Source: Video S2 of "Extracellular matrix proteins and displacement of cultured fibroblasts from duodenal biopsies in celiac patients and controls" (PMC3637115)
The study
The authors grow primary fibroblasts from endoscopic duodenal biopsies of celiac patients and of non-celiac controls. They compare the distribution of matrix-related proteins in fixed, stained cells, and film living cultures to follow cell shape and displacement.

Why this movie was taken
It is the control example of the time-course recordings; a companion movie shows celiac cells. The cells come from subjects without celiac serology or duodenal lesions, and no drug treatment is described. It is a single greyscale transmitted-light view with no fluorescent marker, taken with a 10× magnification setting. Filming began three days after seeding, with one image every 10 min for 72 h, compressed to about 40 s (1 s of movie is about 1.8 h); many file frames are repeats. No clock or scale bar is visible in the frames supplied. For the measurements, nuclei of selected cells were tracked every 12 h, and cell outlines were measured at 0, 36 and 72 h.

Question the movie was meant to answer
How do control duodenal fibroblasts move and change shape over three days in culture, as a reference for celiac cells?

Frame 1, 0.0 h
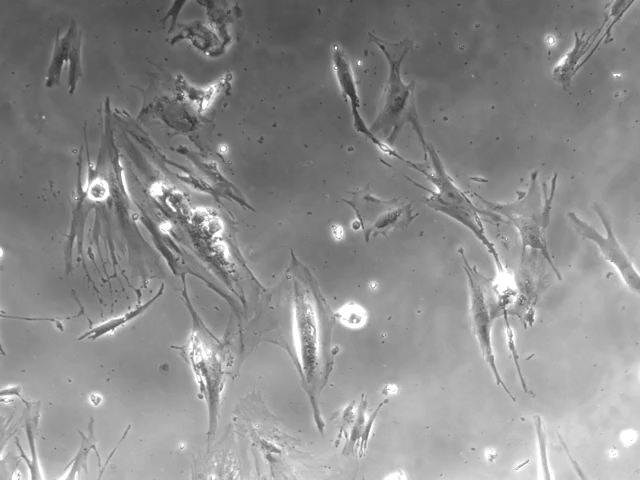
These are primary fibroblasts from the connective tissue of the control duodenum, the cells that build and remodel the collagen- and fibronectin-rich matrix beneath the gut epithelium. In culture, fibroblasts generally grip the matrix-coated substrate through integrin adhesions, push the front forward by actin polymerization, and pull the rear free by actomyosin contraction. Cell shape therefore reflects the balance between adhesion and tension, and the recording asks how that balance plays out as displacement and shape change over three days without disease.

Three days after seeding, the culture is sparse but well attached. Many cells are stretched into spindles or drawn out between several anchored tips, and wide cell-free gaps leave them room to migrate. Several touch neighbours, forming a chain of overlapping processes and a crowded, partly aligned group. In that group, one cell ends in a fan of thin, beaded strands, probably retraction fibres left where its edge withdrew while adhesions held, though a still frame cannot prove direction. A granular, phase-bright mass lies over the group, perhaps dying cells or biopsy remnant. The isolated round, refractile cells are weakly attached, dying or in mitosis; later frames should help separate these, since a mitotic cell would divide and respread.

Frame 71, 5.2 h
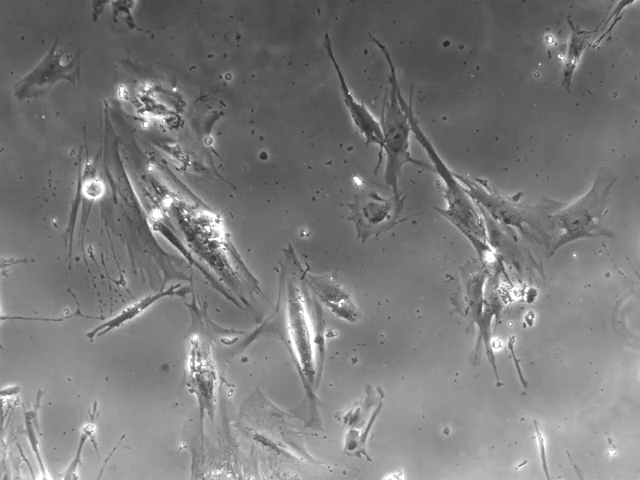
The fibroblasts are actively reshaping, and different cells move independently. The large round cell beside the central spindle flattens over about two hours: it is a bright teardrop at 1.0 h, loses most of its halo by 1.5 h and is a thin, spread cell by 2.6 h. No sister cell appears, so this is more likely late attachment or recovery from rounding than division, with new integrin adhesions letting actin push the edge outward. By contrast, the round cell on the crowded group stays round for 5 h, too long for an ordinary mitosis; it is probably dying or poorly attached.

A forked cell at the edge of the chain moves toward its neighbours and opens a broad lamella as it meets them. In the chain, one cell extends a long process past its neighbours, while a nearby spindle withdraws its tail and shifts its body. The beaded strands barely change, suggesting firmly held remnants. Above the group, a spread cell becomes compact and granular, perhaps contracting or dying.

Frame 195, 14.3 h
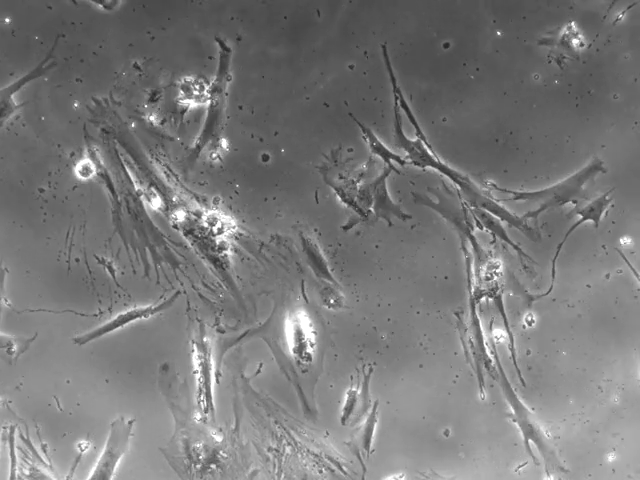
Two chain fibroblasts round up and respread, the first probable divisions in this culture. At the chain's upper end, a spindle still spread at 7.1 h is a sphere by 7.4 h, tethered by a beaded strand, probably a retraction fibre, and is elongated again by 8.5 h. Its neighbour at the crossing point rounds by 10.0–10.3 h and is flat by 10.9 h. Cells are known to dismantle focal adhesions as they enter mitosis (PMC9106588). Such quick recovery argues against death. By 13–14 h a slim forked cell and a broad cell lie where the first spindle stood, plausibly sisters, but overlap prevents a sure count.

Migration continues. From about 8 h, a lower chain cell advances into open space, drawing out a long process. At the chain's side, one forked outline resolves into two cells by 12.7–14.3 h without any rounding, so overlapping cells have separated. In the crowded group, the fan-shaped cell draws back to a row of tapered points, leaving the beaded strands on the substrate, which strengthens the retraction-fibre reading. The group's pointed end opens into a fringed lamella after about 11 h. The central spindle's thick body shortens while a thin sheet spreads around it. The round cell remains round, further against mitosis.

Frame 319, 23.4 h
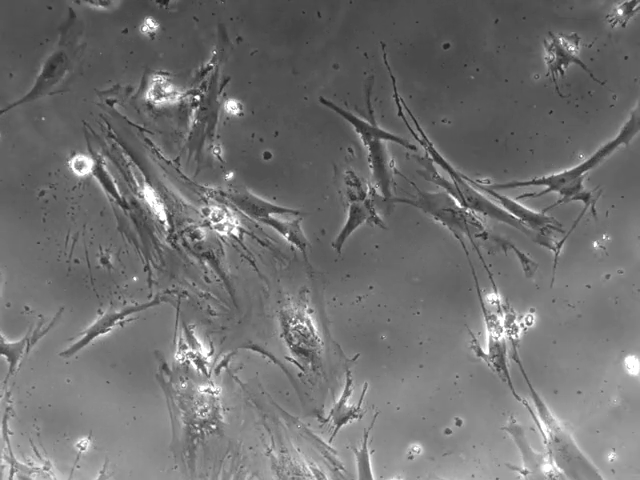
The fibroblasts now turn local shape changes into real displacement, stretching the chain apart. The lower cells move farther into open space, and their links to the crossing cells thin from broad bodies to long, fine processes by 23.4 h. Old adhesions probably hold these tails while the fronts pull away. Refractile granules shift along with the lower cells, so they are probably inside or stuck to them. On the chain's far side, the thin-tailed cell shortens its tail by about 17 h, while its neighbour stretches outward.

The central cell loses its bright, thick body by 17.3 h and then stays broadly flattened, consistent with stronger spreading. Beside the crowded group, a small lamella appears by 15.8 h; its cell later lengthens along the group, perhaps guided by contact. The bright material on the group shifts and regroups, fitting passively carried remnants. The round cell remains round, and I see no clear division.

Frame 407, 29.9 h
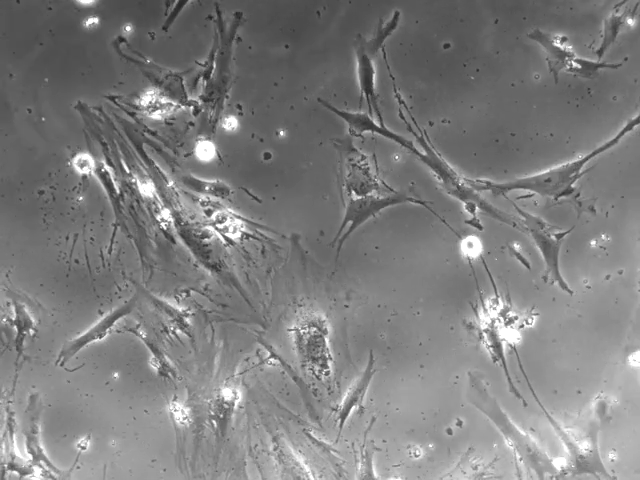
Three spread fibroblasts let go of most of their substrate and round up, and the first has probably divided. The compact, spiky cell far from the chain is a bright sphere at 26.8 h, lengthens by 27.1–27.4 h, and from 28.0 h extends as two bodies in opposite directions from a refractile centre, one pale and one dark. This order fits mitotic rounding, cytokinesis and respreading, although adhering granules hide the junction.

Between 29.3 and 29.7 h, a triangular cell beside the crowded group becomes a bright sphere, and so does a chain cell lying over the long tails. Fine strands still run to the chain cell, probably old processes or retraction fibres. Mitotic entry is likely, but interphase cells that partly lose adhesion can also round and leave retraction fibres (PMC10165398), so division or respreading must decide it.

Elsewhere, migration continues. The upright spindle pulls its body through the chain's crossing point and ends largely beyond it, with a forked front. A ragged cell beside the central cell smooths into a spindle by about 28 h. The long-standing round cell remains unchanged.

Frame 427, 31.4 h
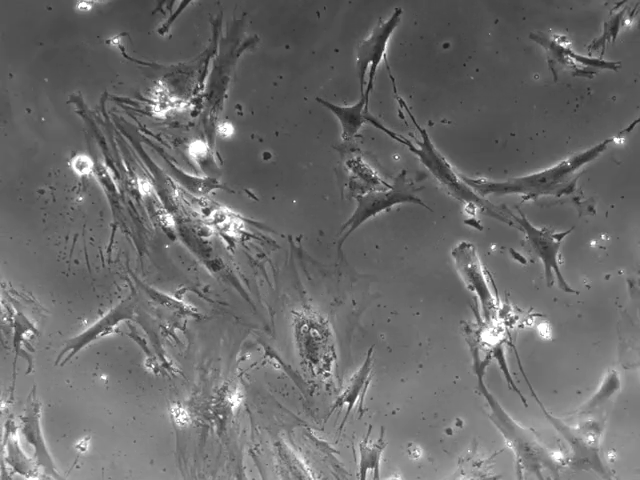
The two rounded fibroblasts now re-adhere, with the chain cell recovering most clearly. Its sphere enlarges by 30.4 h, sends a darker extension along its old strands by 30.6 h, and is an elongated, largely flattened body by 31.4 h. Those strands probably kept substrate contact and guided new adhesions; in other cells, daughters respread along retraction fibres into the mother's former footprint (PMC7614879). This timing argues against death and suits mitotic exit, but overlap with the granular mass prevents a secure count of daughters. The cell beside the crowded group also extends below itself by 30.6 h, yet part stays bright and round, so its outcome remains open.

As the chain cell respreads, its fine link to the arched cell beside the compact granular chain cell disappears, and that neighbour ends in a shorter tip. From below, another fibroblast draws its broad end into a process that reaches the mass. The bright body approaching from the side jumps between 30.8 and 31.1 h, more like loose material than a migrating cell. The long-standing round cell remains unchanged.

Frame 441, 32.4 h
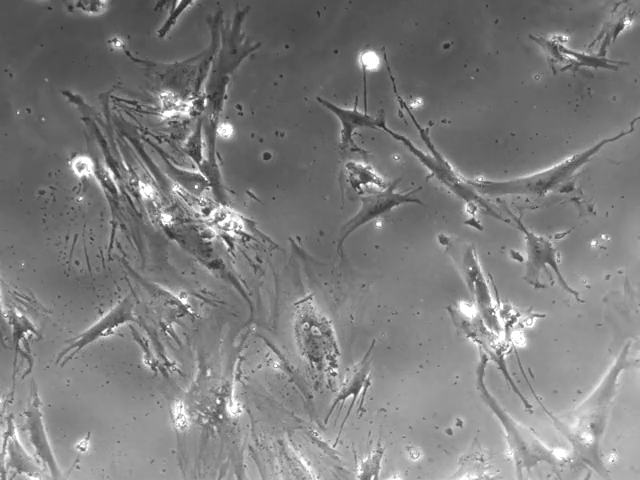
Another fibroblast now lets go and rounds up, while one of the earlier two finishes flattening. The upright spindle at the chain's far end still has a stretched body at 31.5 h, collapses upward by 31.7 h and is a bright sphere by 32.0 h, tethered by thin strands, probably retraction fibres. So fast a collapse suggests adhesion loss with rising cortical tension, as at mitotic entry, but no daughters are visible yet. The small triangular cell it overlapped lengthens along the chain.

The cell beside the crowded group loses its sphere by about 31.7 h and becomes dark, spread processes. By 32.4 h a spiky body and a long process lie there with a bright seam between them. These could be sisters, making mitotic exit plausible and death unlikely, but a neighbour overlaps the long process and prevents a count. The chain cell under the granular mass tapers its broad upper end while a sheet spreads sideways; a bright clump moves along that side from 32.0 h, perhaps carried on it. Below, a neighbour's blunt tip extends into a long, pointed protrusion. The long-standing round cell is unchanged.

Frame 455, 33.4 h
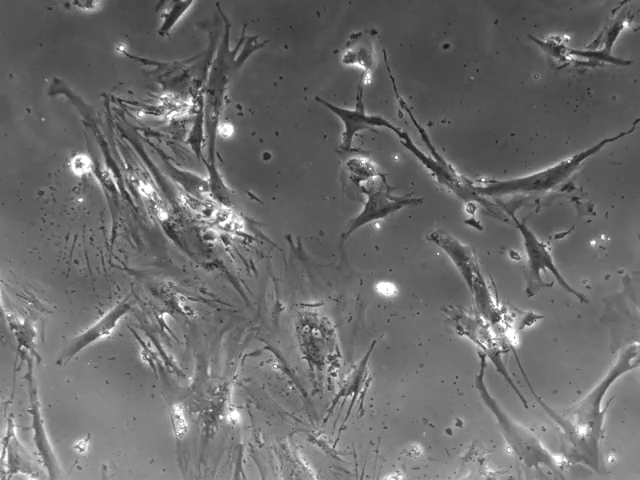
The rounded upright spindle regains its hold on the substrate, completing the same rounding-and-respreading cycle as the earlier cells. It is still a compact sphere at 32.8 h, puts out a dark edge from 33.1 h, and by 33.4 h is becoming a pale, dark-edged patch. Re-adhesion about an hour and a half after rounding argues against death and fits mitotic exit, but separate daughters cannot yet be seen. The bright piece now on the strand toward the triangular cell drifted in from open space after 32.4 h, so it is loose material and not part of the cell.

The chain cell under the granular mass turns its thin upper sheet into a thick, well-defined process, probably as adhesions mature and cytoplasm moves in. The bright clump beside it jumps into open space between 33.0 and 33.4 h, so it was loosely attached material rather than part of the cell's edge.

The compact granular cell beside the arched chain cell enlarges a smooth, bright swelling at its edge, suggesting blebbing or vacuoles and possibly injury. Near the lower chain, the broad cell narrows into a concave, curved arm, consistent with actomyosin tension between anchored ends.

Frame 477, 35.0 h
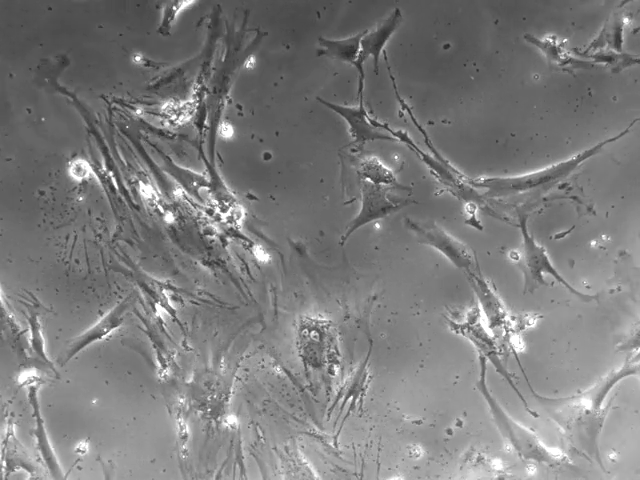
The upright spindle has now most likely completed a division. Its pale, respread patch widens sideways from 33.9 h, holds two dark bodies by 34.3 h, and by 35.0 h shows two flat, angular cells separated by a thin bright seam, as expected of sister cells rebuilding adhesions and crawling apart after cytokinesis. Nuclei are not resolved, so this is strong but not conclusive evidence. The loose bright piece on the strand toward the triangular cell comes off near 34.5 h and drifts toward the crowded group.

The compact granular chain cell loses its swelling by about 34.2 h, which favours transient blebbing over lasting injury. The arched cell beside it pulls in its lower tail and broadens, probably as rear adhesions release.

The chain cell keeps advancing its upper end, which flattens, and a narrowing midway hints at two cells. The clump in open space drifts to the edge of the crowded group and lodges there, consistent with passive transport.

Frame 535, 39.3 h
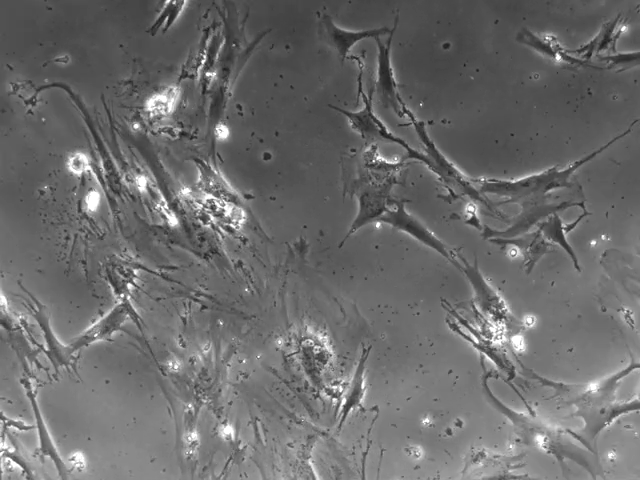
Proliferation continues alongside migration. A spread cell beneath the chain's crossing point pulls in by 35.8 h, is a sphere at 36.1 h and two bright lobes at 36.5 h. It starts to respread by 37.2 h, and two dark, angular cells with a bright seam lie there from 37.7 h and diverge by 39.3 h. The sequence fits mitotic rounding and cytokinesis, the clearest division so far. In the crowded group, another cell rounds up by 37.0 h and flattens within about 1.5 h, also suggesting mitosis, though overlap hides any daughters.

The earlier sister pair crawls apart: one stays broad and triangular while the other elongates down toward the chain, strengthening the division reading. The lower chain cell's upper end meets the arched cell by about 36.5–37 h, restoring contact.

The group's pointed end turns sideways and leaves a small piece behind, presumably still adherent. A loose refractile clump shifts across the group toward the long-standing round cell, which is unchanged. Above the group, a spread cell retracts to ragged strands around the granular mass, perhaps contracting or dying.

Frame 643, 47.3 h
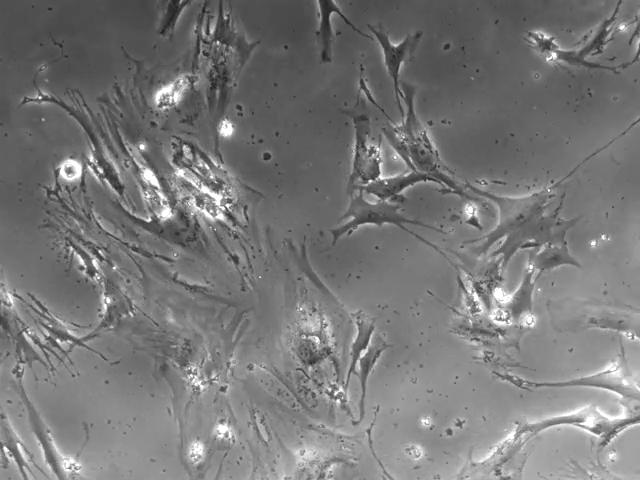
Proliferation continues, with three more fibroblasts rounding within about 2.5 h and two probable sister pairs appearing. The spindle beside the large central cell is a bright sphere by 41.7 h and flat again by 42.8 h; two slender cells divided by a bright seam lie there from about 44.6 h. The sequence fits mitotic rounding, cytokinesis and re-adhesion of daughters. A spread cell below the chain contracts at 41.4 h, is a sphere at 41.8 h and two-lobed by 42.4 h, then lengthens into processes, consistent with division, though overlap prevents a certain count. Near the chain's upper crossing, a third cell is still spread at 43.7 h, a sphere at 44.0 h and respread by 46.4 h. Narrow bodies with a bright seam lie there at 47.1 h, which suits sisters, but neighbours overlap them.

Migration also rearranges contacts. A cell from the pair on the chain's side crawls to the granular mass, while the chain cell beneath loses its thick lower processes to ragged strands, probably by retraction. Its link to the arched cell thins into a fine process.

In the crowded group, a fringed edge advances toward the still-unchanged round cell, while the hooked tip withdraws, leaving a thin strand. The oval body beside the round cell disappears by 42.0 h, so it was probably loose.

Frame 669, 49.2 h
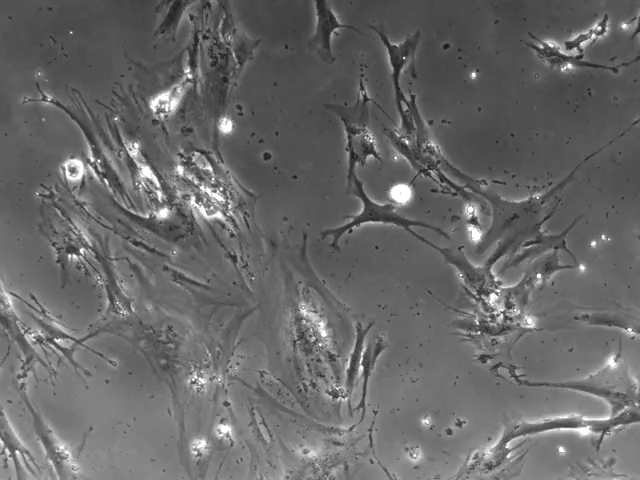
Mitotic rounding probably continues in this culture, with one cell finishing it as another begins. Near the field's edge, in the sparse pair away from the chain, a spindle still spread at 47.9 h is a bright sphere at 48.2 h, two-lobed by 48.9 h and dark, elongated and angular by 49.2 h. That order fits rounding, cytokinesis and re-adhesion, although two daughters are not cleanly resolved. In the upper chain, the cell bridging its neighbours thickens along one edge at 48.9 h and is a sphere by 49.2 h, leaving fine strands, probably retraction fibres. Mitotic entry is likely, but no division is visible yet. The granular neighbour it touched narrows into spiky arms in the same step, perhaps because lost contact changed its tension.

In the lower chain, a broad cell extends an arm to the granular mass by about 48.2 h, while the triangular cell beside it thins and forks. A bright clump leaves the mass by 48.9 h and drifts beyond it, so that part was loose material.

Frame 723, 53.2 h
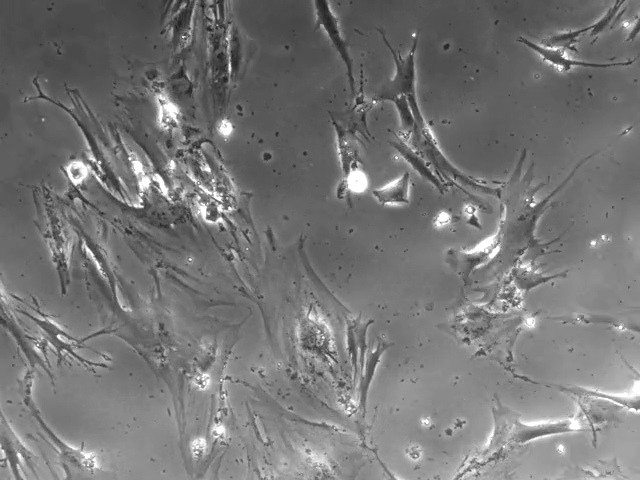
The chain remains proliferative, with three neighbouring fibroblasts letting go of the substrate in turn. The upper-chain sphere becomes two-lobed by 49.8 h, as in cytokinesis, but the lobes draw together from 50.5 h and flatten into one compact, angular patch from 51.2 h. Cleavage may have regressed, or a second daughter may lie under the neighbouring spindle; I can follow only one cell. The narrow cell above the granular mass is still spread at 51.5 h, a sphere at 51.8–52.0 h, irregular at 52.5 h and spreading along a bright-edged crescent by 53.2 h. So quick a recovery favours mitosis over death, but no daughter count is possible. As it rounds, its three-armed neighbour loses contact with it, and that cell has itself collapsed into a sphere by 53.0 h, probably entering mitosis.

Migration fills the vacated space unevenly: the broad cell beside the mass pushes a lamella upward from about 51.2 h, while a spindle above lengthens until it meets the granular chain cell. In the crowded group, the granular fan narrows into a slender body, presumably by retraction. The long-standing round cell is unchanged.

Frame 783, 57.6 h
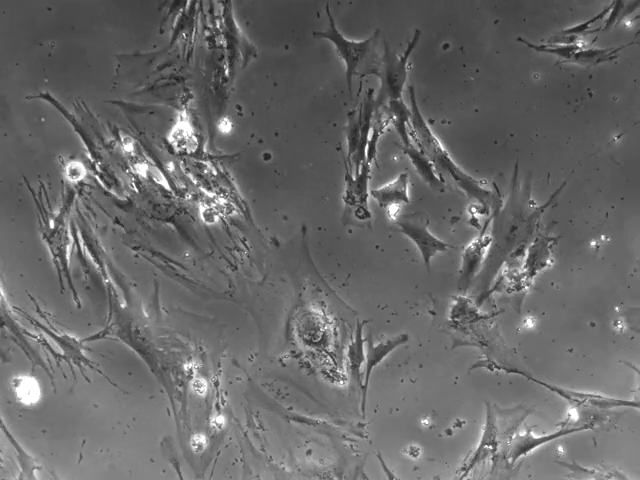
The narrow cell above the granular mass now shows its outcome: its crescent resolves by 54.6 h into two bodies joined by a narrow link. One becomes a three-pointed cell that stays nearly in contact until about 57 h, then separates by 57.6 h and crawls into open space. The other stays slender beside the broad cell, so the earlier rounding was very likely a division, with the daughters rebuilding adhesions and pulling apart.

The sphere beside the granular chain cell flattens between 53.9 and 54.6 h, and narrow parallel bodies with a bright seam lie there by 56.8–57.6 h. These may be sisters, but the granular cell overlaps them. In the distant sparse group, a spindle is bright and compact from 53.3 to 53.9 h while keeping its long processes, and is spread again by about 55 h; mitosis is plausible, but no daughters are resolved.

Near the field's edge below the crowded group, a long curved spindle collapses into a sphere between 56.0 and 56.4 h, probably entering mitosis. A refractile clump drifts onto the small angular chain cell, so it is probably loose. The long-standing round cell is unchanged.

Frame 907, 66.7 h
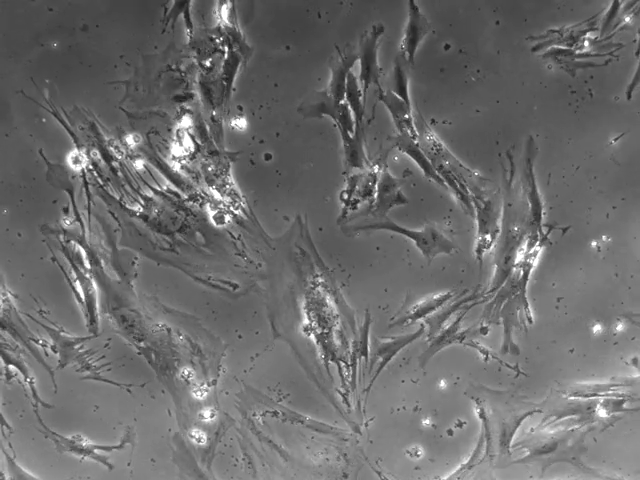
Proliferation persists late in the recording, and rounded cells still recover quickly. The sphere near the field's edge below the crowded group is a long, flat cell by 58.6 h, favouring mitosis over death, though I cannot count daughters. At the chain's upper end, a broad cell collapses to a tethered sphere by 59.9 h and flattens between 61.4 and 62.0 h; two upright neighbours already lay beneath it, so I cannot tell its daughters from them. Its neighbour gives a clearer result: a sphere by 63.2–63.5 h, it is already a short, two-part body at 64.3 h, and two dark cells lie end to end by 66.0 h, as expected after cytokinesis. At the granular mass, a cell swells into a sphere by 62.6 h and sends out a lower process from 63.6 h; recovery fits mitosis, but debris hides any daughters.

Migration rebuilds contacts: lower-chain cells bridge the gap to the central cell's small neighbour by about 61.5–62 h. The forked cell beside the chain stretches toward it until 65.2 h, then draws back, probably as its front adhesions fail. The central granular cell narrows into a spindle, consistent with polarized tension. The long-standing round cell has still not spread.

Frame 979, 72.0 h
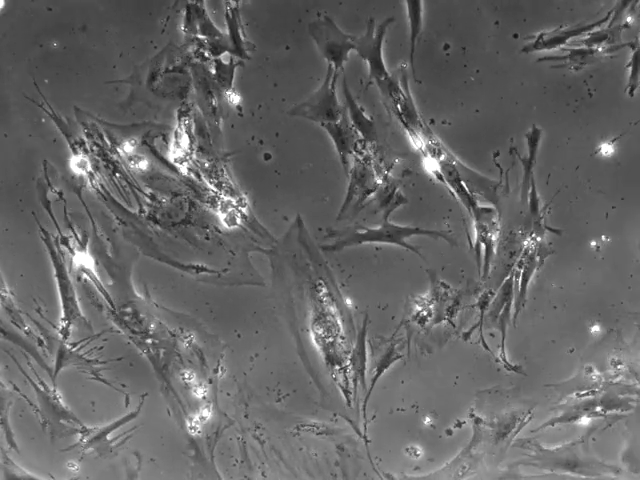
At the end of recording, the fibroblasts are still dividing and remodelling their contacts, but not every rounding recovers quickly. In the upper chain, a spindle thickens from 71.4 h, is a sphere at 71.7 h and splits into two bright lobes by 72.0 h, as expected of cytokinesis; respreading falls beyond the recording. Beneath the long-standing round cell, by contrast, a spread cell collapses into a tethered sphere between 68.6 and 69.1 h, and its body is still bright and angular at 72.0 h, with processes at its base. Slow mitotic exit, failed re-adhesion or injury could each explain that.

The bridge to the central cell's small neighbour fails: its cells turn ragged and granular from 67.6 h and shrink into a compact body, suggesting contraction, perhaps with damage. The forked cell beside the chain instead re-extends, narrowing by 68.5 h and then reaching toward the central cell with several pointed tips. Upper-chain cells broaden into angular lamellae.

A bright body leaves the crowded group at about 70.1–70.5 h, rests in open space for about an hour and is gone by 71.9 h, so it was loose. The long-standing round cell never spreads or divides.

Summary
Control duodenal fibroblasts migrate by extending a front, gripping the substrate and releasing the rear, so their shape follows the balance between adhesion and, presumably, actomyosin tension. At 0 h the culture is sparse, with spindles, branched cells and a crowded, partly aligned group. Within hours, individual cells spread or retract independently. From about 8 to 23 h, chain cells advance into open space and draw out long tails.

Spread cells also round up and usually flatten again within about one to two and a half hours, as in mitosis. Two chain cells do so at 7.4 and 10.0 h, none clearly between about 10.6 and 26.7 h, then roughly nine by 48 h and at least eleven more by 72 h. Clear or likely sister pairs lie in the field from 34.3 h, 37.7 h, 44.6 h and 66.0 h. At 72.0 h an upper-chain sphere has just become two-lobed, while one cell that rounded near 69 h has not fully respread. The cells never form a continuous sheet.

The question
The movie answers this partly. Control fibroblasts move individually and unevenly: chain cells relocate, separate and reconnect, while the central spindle stays near its starting place (0.0, 29.9 and 72.0 h). Shape changes are reversible: that spindle is thick at 0.0 h, flattened at 29.9 h and tapered again at 72.0 h; others switch among spindle, branched and broad forms. Rounding interrupts migration, as the spheres at 29.9 and 49.2 h show, and division supplies new migrating cells, as when the sisters at 35.0 h crawl apart. A moving cell may therefore be a different individual from the one tracked earlier. Speed, directionality and area cannot be judged without tracks or scale, overlap obscures the crowded group, and one field supports no disease comparison.

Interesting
First, roundings are uneven in time: a lull of about 16 h, then neighbours rounding close together, including two by 29.7 h and three between 49 and 53 h. Shared lineage, recovery after seeding, local signals or chance could explain this. The roundings are clear, synchrony uncertain. Lineage tracking with a cell-cycle reporter, compared against randomized timings, would test it.

Second, the central fibroblast shows no division in 72 h and stays large, granular and nearly stationary while neighbours apparently divide. It could be senescent, myofibroblast-like or simply slow-cycling. I am fairly sure of its behaviour, but not of its state. EdU, senescence-associated β-galactosidase and α-smooth-muscle actin staining would distinguish these.

Third, a withdrawing cell leaves beaded strands beside the crowded group, still partly visible at 35.0 h; by 49.2 h other cells occupy that area. These are probably retraction fibres, and might guide later cells, which is a guess. Membrane, integrin and fibronectin labelling, followed by laser removal of strands, would test it.

